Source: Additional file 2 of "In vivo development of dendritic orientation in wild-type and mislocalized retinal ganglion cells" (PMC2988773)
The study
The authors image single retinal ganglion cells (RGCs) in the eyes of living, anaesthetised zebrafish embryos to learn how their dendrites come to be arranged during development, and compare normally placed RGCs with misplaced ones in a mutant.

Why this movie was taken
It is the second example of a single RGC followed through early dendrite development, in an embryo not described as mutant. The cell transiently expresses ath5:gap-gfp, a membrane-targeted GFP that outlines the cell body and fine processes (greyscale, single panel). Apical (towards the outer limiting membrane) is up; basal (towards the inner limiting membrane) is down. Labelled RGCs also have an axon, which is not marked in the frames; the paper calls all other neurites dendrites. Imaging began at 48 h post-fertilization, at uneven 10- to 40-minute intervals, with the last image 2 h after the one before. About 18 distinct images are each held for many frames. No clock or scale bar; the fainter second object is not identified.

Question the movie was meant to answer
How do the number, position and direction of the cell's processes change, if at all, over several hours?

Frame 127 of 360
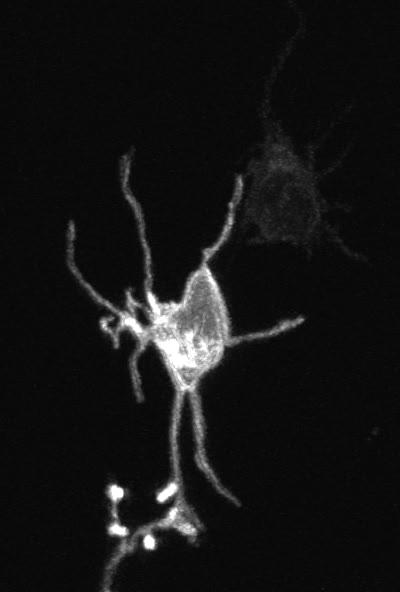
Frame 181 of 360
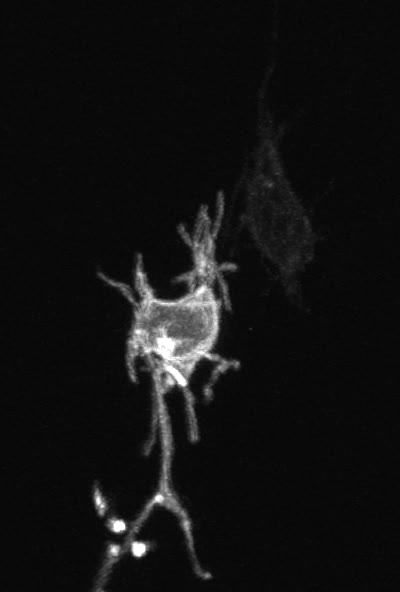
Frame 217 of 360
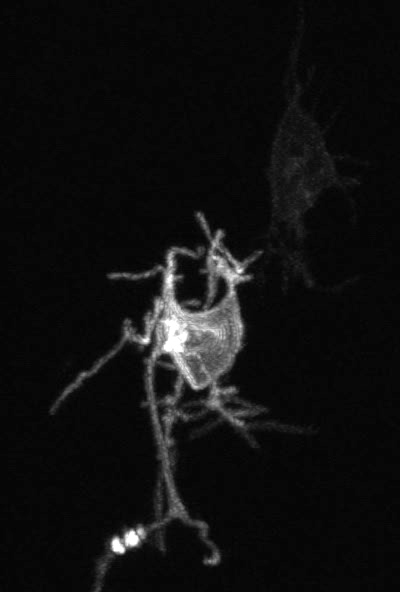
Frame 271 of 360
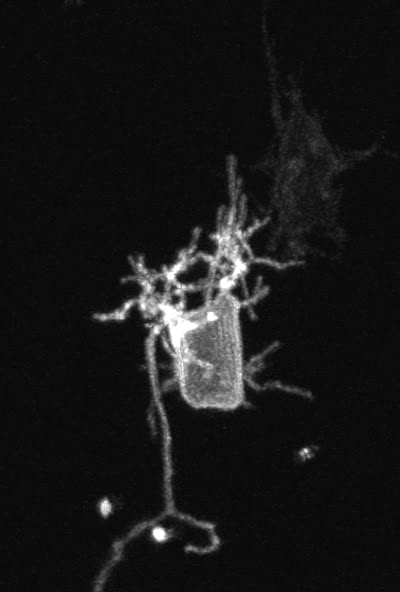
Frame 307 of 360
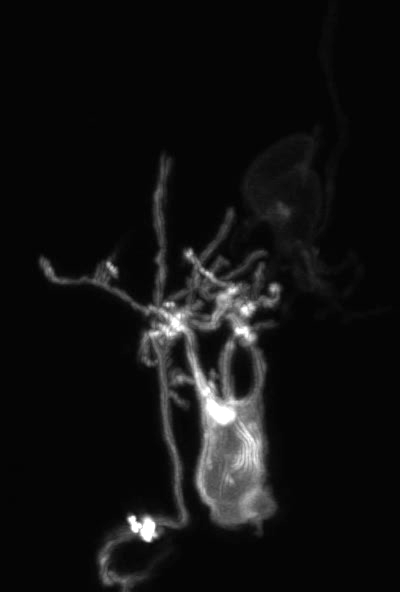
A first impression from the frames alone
The body slides basally past a nearly fixed axon-dendrite junction, slowly at first and then by about a body length. Seen: at 127 the axon candidate leaves the body's basal pole. From 217 the body bulges basally beyond the trunk base, and by 237-289 the axon leaves near an apical corner. After the 2 h gap (307) the body lies about one body length farther basal. Throughout, the trunk base, the arbor and the point where the axon bends along the basal surface keep roughly the same level. The slide therefore begins several images before the large shift and is not only an event of the unseen gap. Inference: the neurite junction is anchored, perhaps by adhesion at the forming inner plexiform layer, and the soma moves through it or is pushed. Dendrites would become apical partly because the soma leaves them. Passive crowding, rotation of the soma or tissue drift could contribute.

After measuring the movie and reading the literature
Retinal nerve cell body drops past its axon
In one fish retinal ganglion cell, filmed once, the place where the axon joins shifted from the bottom towards the top corner of the cell body, and during a later two-hour gap the body dropped almost its own length, leaving the axon on a node shared with dendrites; what moved it is unknown.

What could not be tested comes first. The late images have no 3D view, the last step falls in an unseen two-hour gap, no layer or organelle is marked, and the only comparable time-lapse, cell 1, does not show the axon transfer (0 of 1). Everything below rests on one cell.

The movie holds 18 distinct images, at about 0.083 um/px. Between the last two, the body centre moves about 9 um basally, close to one body length, while the hand-read axon bend and base move about 0.5 um. The neighbour also moves basally, 1.2-2.4 um by threshold, and the arbor about 1 um, so a little shared tissue movement is possible; 6.6-7.8 um remains relative to the neighbour. Turning in place does not move the body centre so far. At the end the body hangs from two stalks, and the axon joins a node with dendritic roots above it. At 51 hpf its exit was basal.

The slow slide is not supported as written. From image 163 to 289 the axon base goes from 3.9 um basal to 0.7 um apical of the body centre. Relative to the bend, 60% of this is the base rising; in raw frame rows it is about half, with the body descending 2.4 um. From image 181 or 235 onward there is no descent relative to the bend. A bright spot also changes sides. Soma turning or reshaping, or a creeping exit site, fits at least as well as a fixed junction. Overlapping strands in images 145-252 leave the exit's timing and identity uncertain, and early changes are close to bend wander and reading error.

Anchoring at the inner plexiform layer, and the force on the body, are inference. By eye the arbor is mainly apical before the descent, so the descent is not the main cause of apical bias; tips were not counted.

The source paper reports tip counts and dendrite dynamics and states that axons exit basally; I found no mention of this movement in the text read or in Figs 1-3. The nearest account opened, a review, says RGC fine positioning usually ends when axons start to grow. Bodies leaving tethered axon tips and dendrite-borne axons are known elsewhere. My ten open-access searches gave no RGC precedent, but they missed Icha 2016. What is left is one RGC body descending past its axon base after axon and arbor exist: a new case of a known kind, possibly a stressed cell. Five-minute 3D imaging of many cells would decide.

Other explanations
Soma rotation in projection: FOR, the axon base and bright spot change sides together with little change of body centre. AGAINST for the last step, turning in place does not move the centre 9 um; a tilt of the tissue was not tested because no late rotation exists. About 50-60% for the early phase, under 10% for the last step.

Exit site creeping up the flank: FOR, the base rises 2-3 um. AGAINST, the body also moves 1.7-2.4 um, and strands overlap in images 145-216. Not separable from rotation.

Body sliding slowly through a fixed junction (first reader): FOR, in raw rows the body descends 2.4 um and its basal edge 2.6 um. AGAINST, the base rises about as much, and no trend against the bend is seen from 181 or 235 onward. About 25-30% for the early phase.

Misidentified axon: two strands cross in images 217-252; the thinner leaves the basal side and ends blindly, and the flank strand may already exist at 145. About 20% for the early shift; the last step does not depend on it.

Drift or re-registration: cannot make 9 um when references move 0.5-2.4 um, but is comparable to the early-phase changes.

Tissue crowding or thinning: the neighbour moves basally too (1.2-2.4 um); a contribution is possible, untested.

Unhealthy cell after long imaging: elongated body with a small basal bulge in the last image. About 15%, untested.

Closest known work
Nearest opened: PMC5767219, a review describing Icha 2016 (passages). Same: basal soma translocation of zebrafish RGCs and later random fine positioning, which 'usually ends when axons of retinal ganglion cells start to grow'. What is left as new: a body descent after axon and arbor exist, passing the axon base. Icha 2016 itself was not found by search and not read.

PMC5561127 (passages opened): olfactory placode cell bodies move passively away from tethered axon tips. Same principle; other cell, stage and anchor.

PMC11536041 (passages opened): cultured hippocampal axon-carrying dendrites arise from a collateral or bifurcation of a precursor neurite. Same end shape, other route.

PMC1636330 and PMC3087191 (passages opened): RGC axons emerge basally with the centrosome apical; the passages read describe no later soma descent past the axon.

PMC4529032 and PMC3607253: openings only.

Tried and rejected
Small opening radii (11-15 px) merged dendritic roots into the body; radii 20-26 were used. Template matching across the last gap was weak and inconsistent (r 0.60 and 0.51; -11 and +17 px), so hand-read bend positions were kept. First-pass neighbour centroids included dendrites and were redone, giving 15-29 px by threshold. A continuous slide from 202 on was rejected because centre-to-bend shows no trend from 235 to 306. No late 3D view or frame within the gap exists to test tilt or the time course.

